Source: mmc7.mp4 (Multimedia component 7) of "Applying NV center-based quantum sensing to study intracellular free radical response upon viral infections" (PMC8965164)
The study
The authors attach Semliki Forest virus (SFV) to fluorescent nanodiamonds (FND) and use the diamonds to sense free radicals in baby hamster kidney (BHK-21) cells.

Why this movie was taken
It belongs to the virus-entry imaging. The virus is labelled with the membrane dye DiO, which self-quenches when crowded and brightens when diluted; the FND has its own fluorescence. DiO was imaged with a FITC filter and FND with an A594 filter, by widefield microscopy, one frame per 5 s for about 25 min in total. The frames show blue and red spots in a single panel; which colour is which channel is not stated. The caption does not give the condition. From file order it is probably the control with conjugates in an empty dish, without cells, but conjugates on BHK-21 cells, with or without ammonium chloride, cannot be excluded. No clock or scale bar is printed.

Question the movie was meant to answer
Do the position and brightness of the spots in each colour change during the recording, and if so how?

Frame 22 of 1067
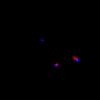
The system is Semliki Forest virus, an enveloped alphavirus, coupled to fluorescent nanodiamonds. DiO sits in the viral envelope, crowded enough to quench itself, while NV centers make the diamond glow without bleaching. In BHK-21 cells, SFV is known to enter by clathrin-mediated endocytosis. Endosomal acid then rearranges its E1 protein, which fuses the envelope with the endosomal membrane; DiO spreads into that membrane and brightens. Ammonium chloride blocks the acidification and so the fusion. Without cells there is no endosome, so DiO should hold steady or bleach, unless dye leaks or particles aggregate. The recording therefore tests whether virus and diamond stay together and whether DiO dequenches.

At this early point, two sites carry both signals side by side with partial overlap, as expected for virus-diamond conjugates or small clusters of them. The two labels are offset in opposite directions at these sites, so a uniform channel shift cannot explain both; loose clustering or movement between exposures might. A third, dimmer site shows mainly one label, perhaps a free virus or diamond, since the channel assignment is not given. No cell outline is visible, but fluorescence alone would not reveal unlabelled cells. One frame cannot show fusion; it sets the baseline.

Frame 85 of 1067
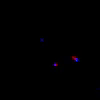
The virus-diamond conjugates stay anchored, and DiO shows no sign of dequenching. Over roughly a minute and a half (if the movie spans 25 min), both paired sites and the dimmer third one hold their positions. A particle this small, free in water, would diffuse away within seconds, so these are probably stuck to a surface: glass in an empty dish, or possibly a cell membrane. Nothing moves in directed runs as endosomes do on microtubules.

The overlap at the left-hand pair shifts between its two halves, but the other sites creep slightly the same way, so this is probably subpixel drift rather than rearrangement. A faint signal at the field edge could be a particle brought in by that drift, or a new arrival.

The label seen mainly in the pairs dims by about 15% at both. The label shared by all three sites also weakens at the left-hand pair, but not at the right-hand pair and hardly at the third site. Bleaching would fit whichever label is DiO, but drift or focus could do the same. The opposite offsets persist, which makes my earlier suggestion of movement between exposures less likely and favours clusters of neighbouring, attached particles.

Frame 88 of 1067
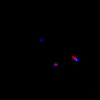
The virus-diamond conjugates stay attached, and nothing here looks like membrane fusion. The interval covers only about 4 s, roughly one acquisition step, and all three sites keep their places and the pairs keep their opposite offsets. One label brightens modestly at both pairs together, more clearly at the right-hand one. Fusion should fire at independent times in separate viruses, so a small, shared rise more likely reflects focus or illumination than DiO escaping self-quenching. If this is the label that dimmed earlier, the recovery also weakens my bleaching explanation, since bleached dye does not normally come back. The slight reshaping within the right-hand pair is too small to call a rearrangement.

The faint signal at the field edge is gone, although the anchored sites barely shift. That makes drift a weaker explanation than I suggested; a loose particle passing through is possible, but so is noise.

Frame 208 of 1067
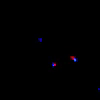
The virus-diamond conjugates remain attached, with no convincing sign of fusion over almost three minutes. Both pairs and the third site shift together by about the same small distance in the same direction, so the stage or the whole surface drifts while the particles hold their spacing. Endosomes in a living cell would be expected to move independently, so this fits particles stuck to glass, though a quiet cell surface is not excluded.

A particle at the field edge reappears early and then stays, consistent with drift bringing an anchored neighbour into view; this revives the drift explanation I doubted in the last note. Like the third site, it shows mainly the same single label, so that label's carrier probably also exists unpaired.

At the left-hand pair the two labels now look more separate, but the change follows the drift across coarse pixels and need not mean detachment. The shared label brightens at every site: by about half at the third site, by about 40% at the left-hand pair and only slightly at the right-hand pair, where the display is close to its ceiling. The label seen mainly in the pairs shows no matching gain at the right-hand pair. Fusion should fire separately in each virus, so a rise spread over all sites suggests focus or illumination in that channel, although slow DiO dequenching by leakage cannot be excluded.

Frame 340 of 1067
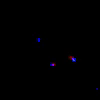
The virus-diamond conjugates remain attached over roughly three more minutes, with no brightening I would assign to fusion. All four sites move together by about the same small step, keeping their spacing, so the surface is still drifting under anchored particles. The particle at the field edge, now fully in view, moves in with the others, which favours an anchored neighbour over a loose one.

At the left-hand pair the two labels overlap again, so the separation I noted last time was probably pixel sampling, not virus leaving diamond. The third site keeps brightening in the shared label, by about a quarter and mostly in the first half minute. Its total signal rises, so narrowing onto fewer pixels does not account for it. The right-hand pair gains almost as much, the left-hand pair does not, and the edge particle loses about a third. If this label is DiO, some dequenching at the third site is possible, but the change continues a slow rise rather than an abrupt fusion step.

The label seen mainly in the pairs fades gradually at both, by a fifth to a third. Bleaching is plausible if it is DiO, since NV centers do not bleach, but drift across pixels or defocus could contribute.

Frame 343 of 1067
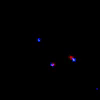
The virus-diamond conjugates stay attached, and their brightening over these 4 s or so is unlikely to be fusion. All four sites hold their positions and both pairs keep their opposite offsets, so nothing suggests that virus and diamond are separating or being carried by a cell. The label shared by all sites rises slightly at both pairs and the third site, while the dim edge particle stays about the same. The label seen mainly in the pairs also recovers, clearly at the right-hand pair and less so at the left. DiO dequenching should raise only one label, at independent times in separate viruses. A near-simultaneous rise in both labels therefore points to focus, illumination or a refresh of the compressed video, especially as a similar shared step occurred earlier.

This recovery weakens my last note's bleaching explanation, since bleached DiO would not normally return; a slower loss could still lie underneath.

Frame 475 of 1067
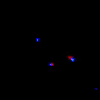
The virus-diamond conjugates still behave as fixed particles, with no sign of fusion or uptake after roughly three more minutes. All four sites creep in the same direction by a similar distance, less than one coarse pixel, which again points to drift of the surface rather than transport by a cell. Both pairs keep their opposite offsets, so virus and diamond have not visibly parted; the shifting overlap in the left-hand pair follows this drift.

The edge particle brightens early, then dims as its signal spreads over two pixels. This reversible change argues against DiO dequenching, because dye diluted into a cell membrane should not become quenched again. The third site keeps its earlier gain in the shared label and adds slightly to it.

The label seen mainly in the pairs loses its brief gain and ends about 10–15% dimmer at both, while the shared label falls less at the left-hand pair and rises at the right-hand one. Slow bleaching is therefore plausible again if the fading label is DiO, though sampling could contribute. The last rise was probably a passing imaging or video effect.

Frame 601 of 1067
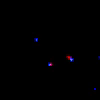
The virus-diamond conjugates remain anchored and show no fusion or uptake over roughly three more minutes. All four sites drift the same way by about half to one coarse pixel, and a little past the middle a fifth particle starts to enter from the side the drift comes from. Like the third site, it shows mainly the shared label, so it is probably another fixed, unpaired virus or diamond rather than a new arrival from solution. This common motion still fits particles on glass better than endosomes inside a cell.

The lower edge particle regains its peak as its signal narrows from two pixels to one, which sampling explains. Its total signal also ends about a third higher after a brief maximum, so sampling is not the whole story and focus or some DiO dequenching could contribute. At the left-hand pair the overlap shifts again, but the offset keeps its direction.

The label seen mainly in the pairs brightens at both together near the end. Its earlier dimming was therefore not simply bleaching, and such a shared step more likely reflects sampling, focus or video refresh than fusion.

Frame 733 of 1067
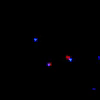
The virus-diamond conjugates remain stuck over roughly three more minutes, with no fusion or uptake that I can identify. All the particles creep together in the same direction as before, by up to about one coarse pixel, and the fifth one comes further into view, roughly doubling its signal. This still favours passive drift of a surface, probably glass, over independent endosome transport.

At the left-hand pair the two labels gradually come to share a pixel, while at the right-hand pair the shared label narrows; both keep their offset directions and distances, so neither virus-diamond binding nor separation is needed to explain this. The lower edge particle spreads over two pixels and its peak falls, but its total signal does not, so it is being sampled differently rather than losing label.

The label seen mainly in the pairs weakens, then recovers at both near the end, by about a fifth to a quarter. Recurrent, shared recovery fits focus, illumination or video encoding better than DiO dequenching, and argues against bleaching as the main cause of the dimming.

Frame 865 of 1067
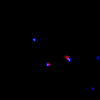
The virus-diamond conjugates still behave as fixed particles, with no fusion or uptake I can identify after roughly three more minutes. All five sites creep the same way by up to about one coarse pixel, bringing the fifth particle further into view, so the drifting surface carries them and no cell needs to be transporting them.

At the left-hand pair the two labels resolve into neighbouring pixels, in the same order as before, but their centres come no further apart. Drift across the pixel grid explains this, and virus has not left diamond. The fifth particle's peak falls as its signal widens, although its total grows as more of it enters the field. The lower edge particle's peak rises as its signal narrows, with only a small gain in total. DiO dequenching need not be involved in either.

The label seen mainly in the pairs fades by about 7% at both, which is weak evidence for bleaching because larger losses have already recovered. No shared brightening step is evident this time.

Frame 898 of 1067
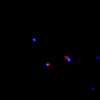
The virus-diamond conjugates stay anchored and show no fusion or uptake over roughly 45 s. All five sites hold their places to within a fraction of a coarse pixel, and both pairs keep their offsets, so virus and diamond show no sign of parting and no cell appears to be moving them.

The label seen mainly in the pairs weakens by about 8% at the right-hand pair, mostly near the end, while at the left-hand pair it wavers without a clear net loss. Some DiO bleaching is possible, but earlier losses of this size recovered, so this one is not yet evidence of a lasting decline. At the right-hand pair the shared label gradually becomes more compact without a clear gain in brightness, which fits slow drift across pixels better than dye spreading into a membrane. The fifth particle is perhaps a little dimmer. None of these sites shows the abrupt, isolated rise that DiO dequenching would predict.

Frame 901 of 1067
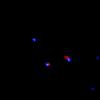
The virus-diamond conjugates stay attached, and nothing over these 4 s or so, about one acquisition step, looks like fusion or uptake. All five sites hold their places and both pairs keep their offsets, so virus and diamond show no sign of parting.

The fifth particle loses about a quarter of its signal, mainly in its outer half, while the shared label at the left-hand pair gains about a sixth as it extends faintly in the drift direction; the lower edge particle extends the same way without getting brighter. DiO dequenching in one virus could raise one site alone, but here one site rises and another falls at the same moment, just as the video refreshes its whole picture. Refresh and drift across coarse pixels therefore explain these changes better than dye spreading from a viral envelope. The label seen mainly in the pairs hardly changes, so this step adds no evidence for bleaching.

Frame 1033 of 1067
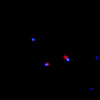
The virus-diamond conjugates remain fixed over roughly three more minutes, with no clear sign of fusion or uptake. All five sites again creep the same way, by up to about one coarse pixel, which fits particles stuck to a drifting surface, probably glass. At both pairs the labels come to overlap more while keeping their offset directions, so virus and diamond need not have moved relative to each other.

The main event is in the label seen mainly in the pairs: around mid-interval, within about 10 s, it rises by the same proportion at both, a little over a quarter, and stays higher at both to the end of the interval. The shared label does not rise with it. Two separate conjugates would not be expected to fuse at the same moment and by the same proportion, so a lasting change of focus, exposure or display in that channel is the likelier cause. The gain also weakens the bleaching explanation.

The fifth particle brightens as its signal narrows, while the lower edge particle loses signal and spreads, again following the drift. A faint trace of the second label at the lower particle is no stronger, relative to its main signal, than at the third site, so it is not evidence of a partner.

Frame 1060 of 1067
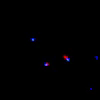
The virus-diamond conjugates reach the end of the recording still anchored, with no sign of fusion or uptake over these last 40 s or so. Both pairs keep their opposite offsets and hold nearly still. The shared label extends faintly in the drift direction at the third site and, intermittently, at the fifth, as expected for fixed particles creeping across coarse pixels. The lower edge particle narrows to one pixel only at the end and still looks mainly single-labelled.

The label seen mainly in the pairs holds the higher level it reached in its last shared step, with no further trend.

Across the whole movie, positions changed by common drift. Brightness mostly fluctuated, often at several sites together, but two changes lasted: the shared label at the third site more than doubled over the first several minutes, and the pair label stepped up late at both pairs. Neither was an abrupt event at one virus, so fusion is not shown. Stationary, unparted conjugates are what a cell-free dish should give, but cells with fusion blocked or not yet begun cannot be excluded.

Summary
Semliki Forest virus carries self-quenched DiO in its envelope. In cells, endosomal acid is known to trigger E1-driven fusion (PMC5025721), which should dilute and brighten the dye, while the coupled nanodiamond's NV centers glow stably. No such sequence can be identified here.

From frame 22 (about 0.5 min, assuming 25 min in total), two sites carry both labels and a third carries mainly one, the "shared" label. All stay attached while creeping together in one direction, about 4–5 coarse pixels or a tenth of the field by frame 1060 (about 25 min). Drift brings two more particles into view, one established by frame 208 (5 min) and the other by frame 601 (14 min). The pairs keep their offsets, so virus and diamond do not visibly part. The labels fluctuate, often together at several sites. Two changes last: the shared label rises about two and a half times at the third site between about 2 and 9 min, and the label seen mainly in the pairs steps up by a little over a quarter at both pairs near frame 965 (about 22.5 min).

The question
Position changes in both labels, but almost entirely by common drift: frames 22, 208, 601, 898 and 1060 show fixed spacing and unchanged offset directions. The label seen mainly in the pairs fluctuates without a steady trend until its late, simultaneous step, which is too similar at the two pairs to be separate fusions. The shared label rises most at the third site, but also at the lower edge particle (roughly half again after it is fully in view) and, early on, at both pairs. So the rise is common rather than private to one virus.

The movie answers clearly for position and partly for brightness, because compression, coarse pixels and display saturation limit intensity measurements. It does not identify the condition. In the paper's other two-label movies the conjugates behave differently: in one the two labels swing around each other and one of them brightens strongly, and in the other both travel together across much of the field. Against these, particles stuck to cell-free glass fit best here, but a quiet cell surface, or cells with fusion blocked or not yet begun, cannot be excluded.

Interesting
1. The two labels sit about half a coarse pixel apart at the left-hand pair and about one and a half at the right-hand pair, in opposite directions (frames 22–1060). These may be clusters of neighbouring viruses and diamonds rather than one-to-one conjugates. Moderately sure; the pixel size is unknown. Two-color bead registration and correlative electron microscopy would test it.

2. Three particles carry mainly the shared label, and none visibly carries only the other. The shared label is drawn on the same graded intensity scale as the paper's single-label movies, where it brightens strongly in one and fades in another, as a dye would and a diamond should not. It is therefore probably DiO, and these three are probably viruses or dye aggregates without a detectable diamond. Moderately sure, since no caption assigns the channels. Single-label controls and an envelope-protein antibody would help.

3. The shared label's rise could be a focus change in that channel, or slow DiO dequenching by leakage without fusion. Low confidence, because it was gradual, was seen to differing degrees at several sites, and is distorted by the display scale. Raw intensities from many particles, focus-locked imaging, fusion-blocked virus and a final detergent step to dequench all DiO would separate these.

